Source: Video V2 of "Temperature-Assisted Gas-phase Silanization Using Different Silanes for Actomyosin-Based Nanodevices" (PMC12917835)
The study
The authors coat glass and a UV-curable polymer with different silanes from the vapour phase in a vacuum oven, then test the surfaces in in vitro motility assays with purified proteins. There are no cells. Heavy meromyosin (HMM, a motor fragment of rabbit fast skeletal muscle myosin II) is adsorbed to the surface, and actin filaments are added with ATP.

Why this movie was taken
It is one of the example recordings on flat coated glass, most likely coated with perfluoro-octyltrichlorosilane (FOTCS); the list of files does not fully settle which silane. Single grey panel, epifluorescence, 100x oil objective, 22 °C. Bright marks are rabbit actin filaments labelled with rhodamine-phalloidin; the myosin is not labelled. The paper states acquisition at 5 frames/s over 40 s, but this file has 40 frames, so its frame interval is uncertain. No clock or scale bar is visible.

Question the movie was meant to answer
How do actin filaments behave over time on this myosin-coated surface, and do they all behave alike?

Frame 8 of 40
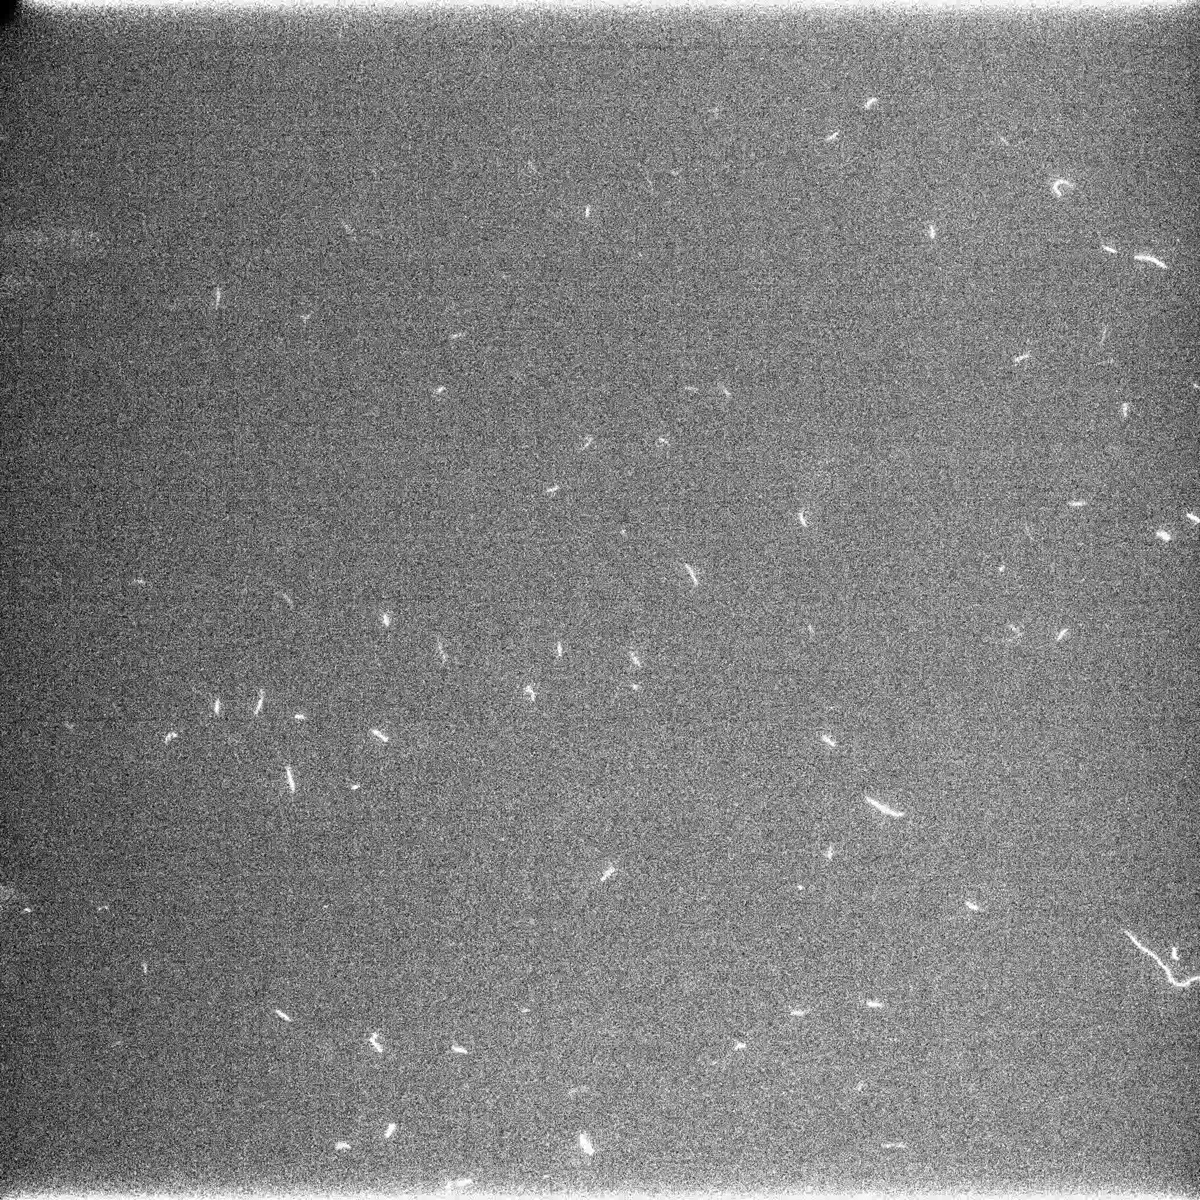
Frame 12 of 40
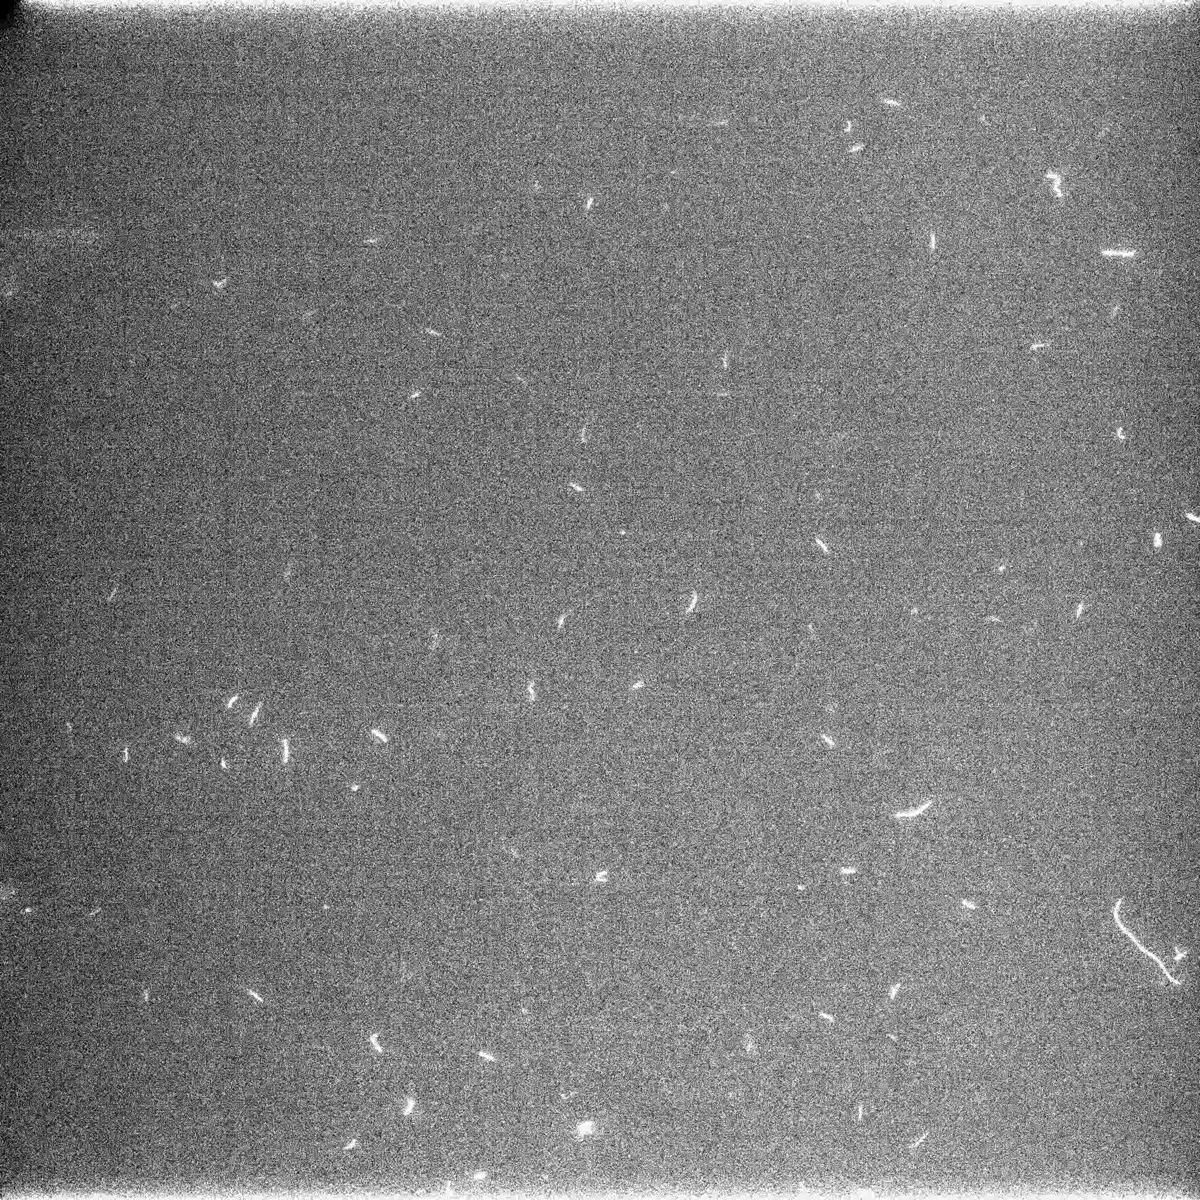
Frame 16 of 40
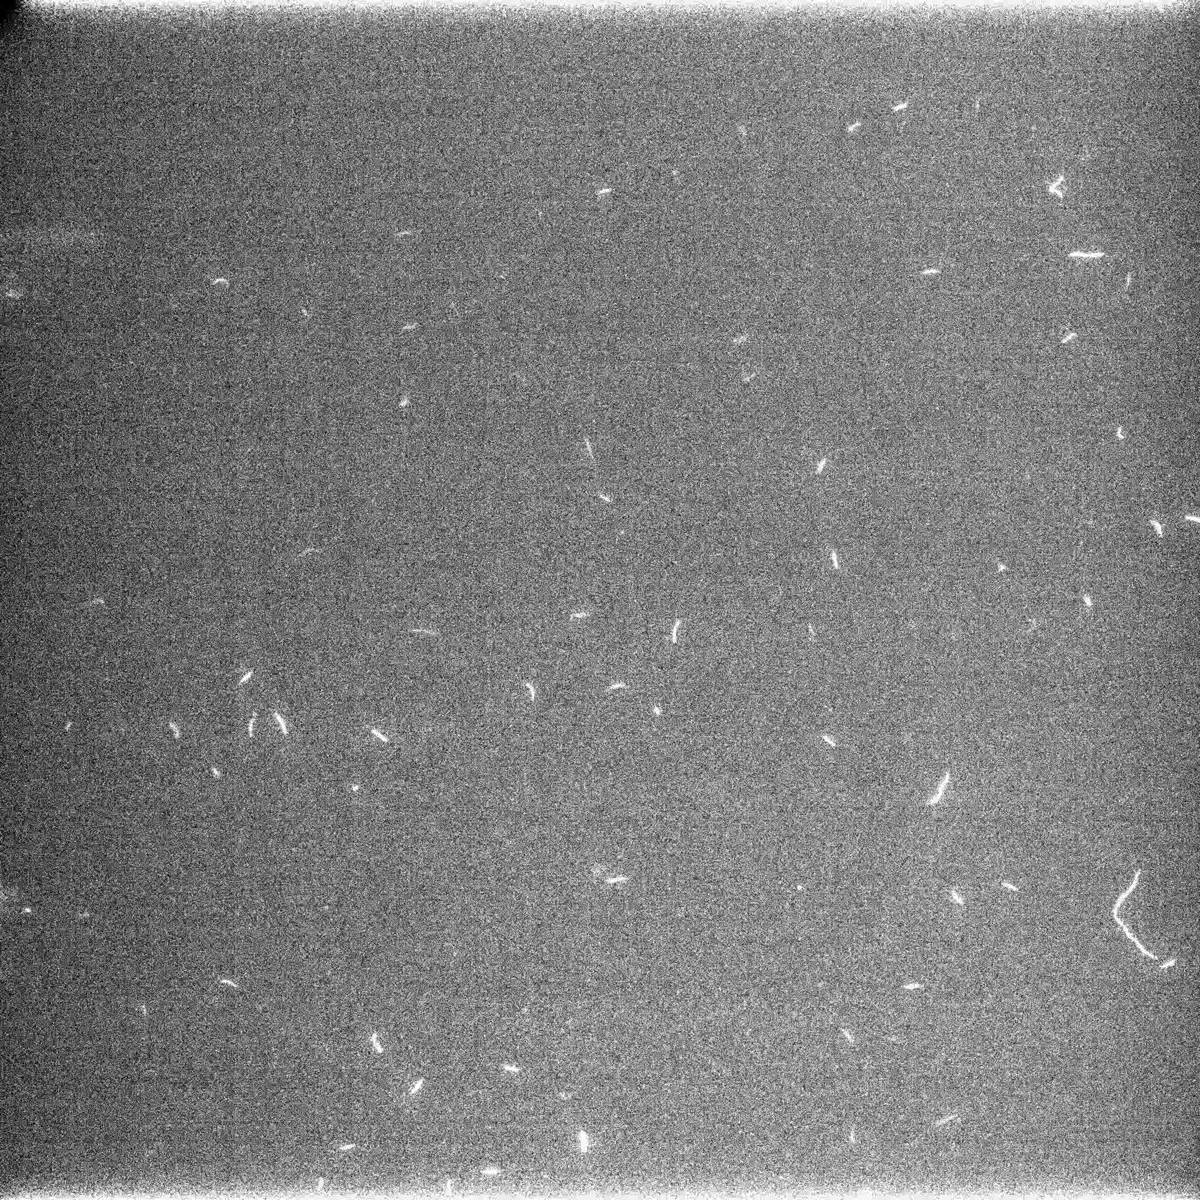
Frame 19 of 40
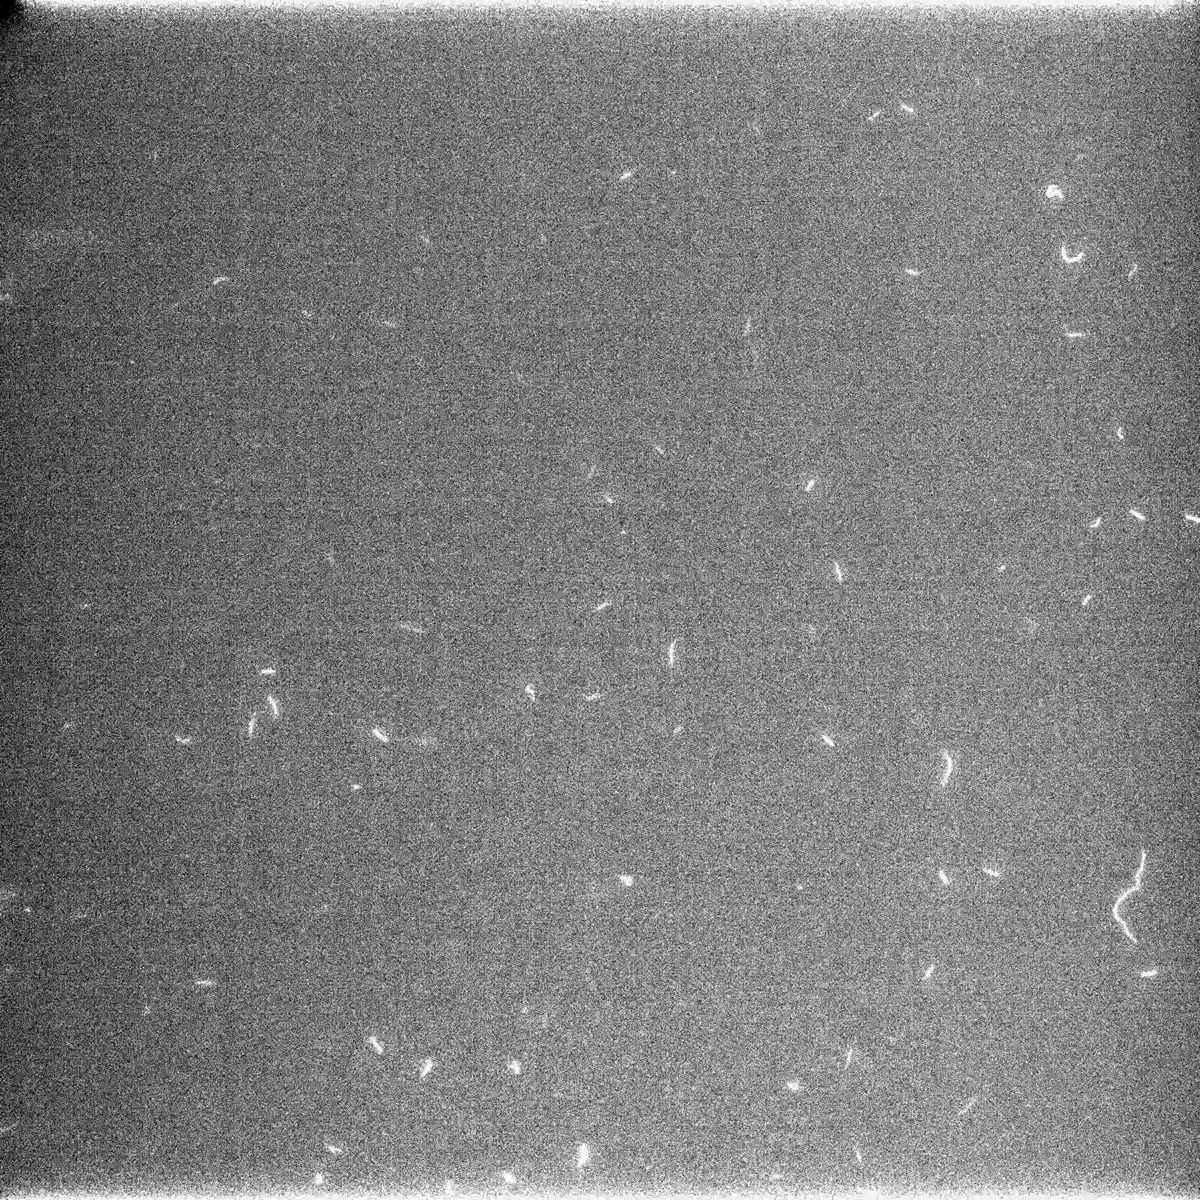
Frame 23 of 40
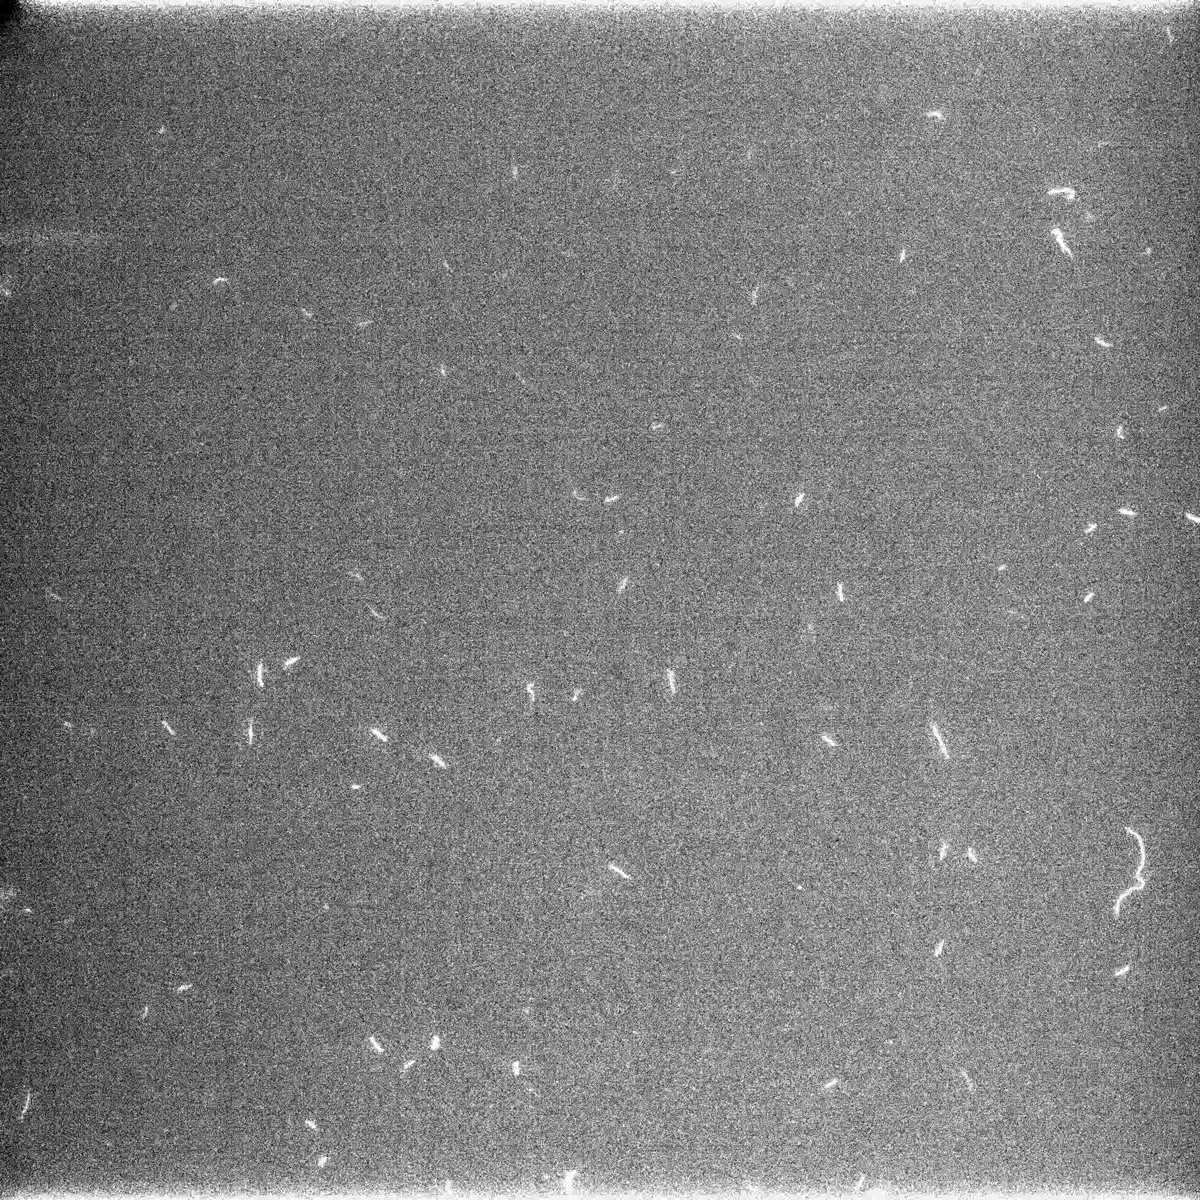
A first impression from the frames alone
Two different filaments lose speed at the same spot about 20 frames apart. Seen: a short slider heading leftward slows at about frames 7-8, stays nearly still until about frame 14, then leaves. A second short filament, arriving from below left at normal pace in frames 25-28, slows at about frames 29-31 within about one filament length of that place. The notes do not link the two. Inference: a fixed surface feature, such as a patch of non-cycling HMM heads or bare sticky coating, acted on both. This supports the sticky-site reading more directly than the upper-right pair, because the first filament left long before the second came. Chance remains possible with only two events, and positions were judged by eye.

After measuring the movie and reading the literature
Two filaments slow nearby, perhaps by chance
Two sliding actin filaments did slow within about half a micrometre of each other some 22 frames apart, but this is one pair among 54 scattered slowdowns, too few passes over the same ground exist to tell a shared sticky point from chance, and no other movie shows a convincing repeat.

Two actin filaments slow close together. Filament A slides in at 7.3 px per frame, almost stops at (969,905) in frames 8/9-14, and leaves at its former speed. Filament B arrives at 7.6 px per frame and slows sharply at frame 30. The onsets are 3.9 px apart, under a quarter of the apparent filament length, and 22 frames apart. Drift, repeats and mis-tracking do not explain this. The observation stands, with one correction: B's event is not a pause but a crawl at 2.5 px per frame until the movie ends.

Whether a fixed sticky feature caused both cannot be told. The decisive test, many passes over the same spot, cannot be run: only four passes within 9 px of any slowdown site come after its slowdown, and one is B. The movie holds 54 slowdown onsets in 41 of 83 motile tracks; A-B is the only pair within 20 px. Random placement along own paths gives a pair within 5 px in about 4% of trials, before allowing for post hoc choice.

Against a patch, A had run along 8 of 10 of B's slow positions at about 7 px per frame, and B stayed slow after its rear had left A's holding place. Against simple chance, these two tracks alone would give so short a distance in 0.8% of placements, and B's front end at onset lies a few pixels from A's rear end during its hold. Apart from the pair, 0 of 9 passes near slowdown sites were slow, compared with 13.5% at control sites, yet these passes were somewhat slower overall (median 4.9 vs 6.9, p 0.06; p 0.025 for the closest five, 0.21 for ten within 12 px). The sample permits rare or weak traps. B also dimmed by about 16%, fifth lowest of 54 tracks, with no piece seen to leave.

In other movies, file 002 shows no excess of shared sites once departure and arrival are required, though a looser rule did show one; file 006, same coating, shows none significant with the loose rule. Files 004 and 005 are barely testable or untestable.

The paper already sketches filaments stuck on 'dead-head' spots (Fig. 4n) but reports only mean speeds and motile fraction (Figs 5, S4). Dead heads as obstacles (PMC6494787) and pauses from strongly binding motors (PMC5524339) are known. My verdict: a real coincidence within ordinary stop-and-go motility; chance about 50%, a point trap about 35%, cause untested.

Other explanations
1. A point-like trap (dead HMM head or tiny bare spot) near (976,907) that held A and tripped B. About 35%. For: 3.9 px; pair-specific chance 0.8%; A's rear and B's front end coincide within a few px; passes near other slowdown sites tend to be slower than controls (weak). Against: A's front and body slid over that point in frames 6-7 before it slowed; B's crawl in frames 36-40 outlasts contact; no excess of shared sites in 002 (strict) or 006.
2. An extended sticky patch. About 4%. Against: A ran along 8 of 10 of B's slow positions at about 7 px/frame. For: only if the patch changed in between, untested.
3. Something about B itself from frame 30 (bound debris, loss of a piece, altered contact). About 8% as the whole story. For: lasting crawl; brightness 0.84 +/- 0.055 of earlier, 5th lowest of 54 tracks by segmented brightness. Against: post hoc; no detached piece seen; 10 tracks contain sustained crawls.
4. Tracking, drift or focus artefact. About 3%. Both tracks are unambiguous by eye and neighbours moved normally.

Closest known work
PMC5524339 (opened, passages; nearest): actin on skeletal HMM plus 0.01% surface-bound G680V myosin alternates pauses and sliding. Same stop-and-go behaviour, there caused by added strongly binding motors; no location test in the passages read.
PMC6494787 (opened, passages): dead HMM heads act as obstacles; blocking actin or affinity purification raises the motile fraction. No two-filament site test in the passages read.
PMC12917835 (source, opened): dead-head spots as a sketch.
PMC9719553 (opened, passages): gliding microtubules pinned by an obstacle, 'most probably a defective kinesin motor or a dust particle'; about breakage.
What is left as new: one pair of filaments slowing near one place, not shown to be more than chance. Searches gave nothing closer, though they match titles and abstracts only.

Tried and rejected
Fixed fluorescent fragment at the site: none. Slow fraction vs brightness or length: Spearman p 0.83 and 0.12. Movie-wide slowing: slow fraction per frame 0.11-0.33, no burst at frames 8 or 30. Any-slow revisits with the looser criterion: 3 of 11 vs 34% at controls. The loose excess in file 002 fell to expectation with the strict rule; I infer broken tracks or filaments that never left, but did not verify it by eye (montage in a check was blank). '2 pairs within 10 px' in the main movie is B counted twice. No planted-trap positive control was run, so the movie-wide null has limited weight.

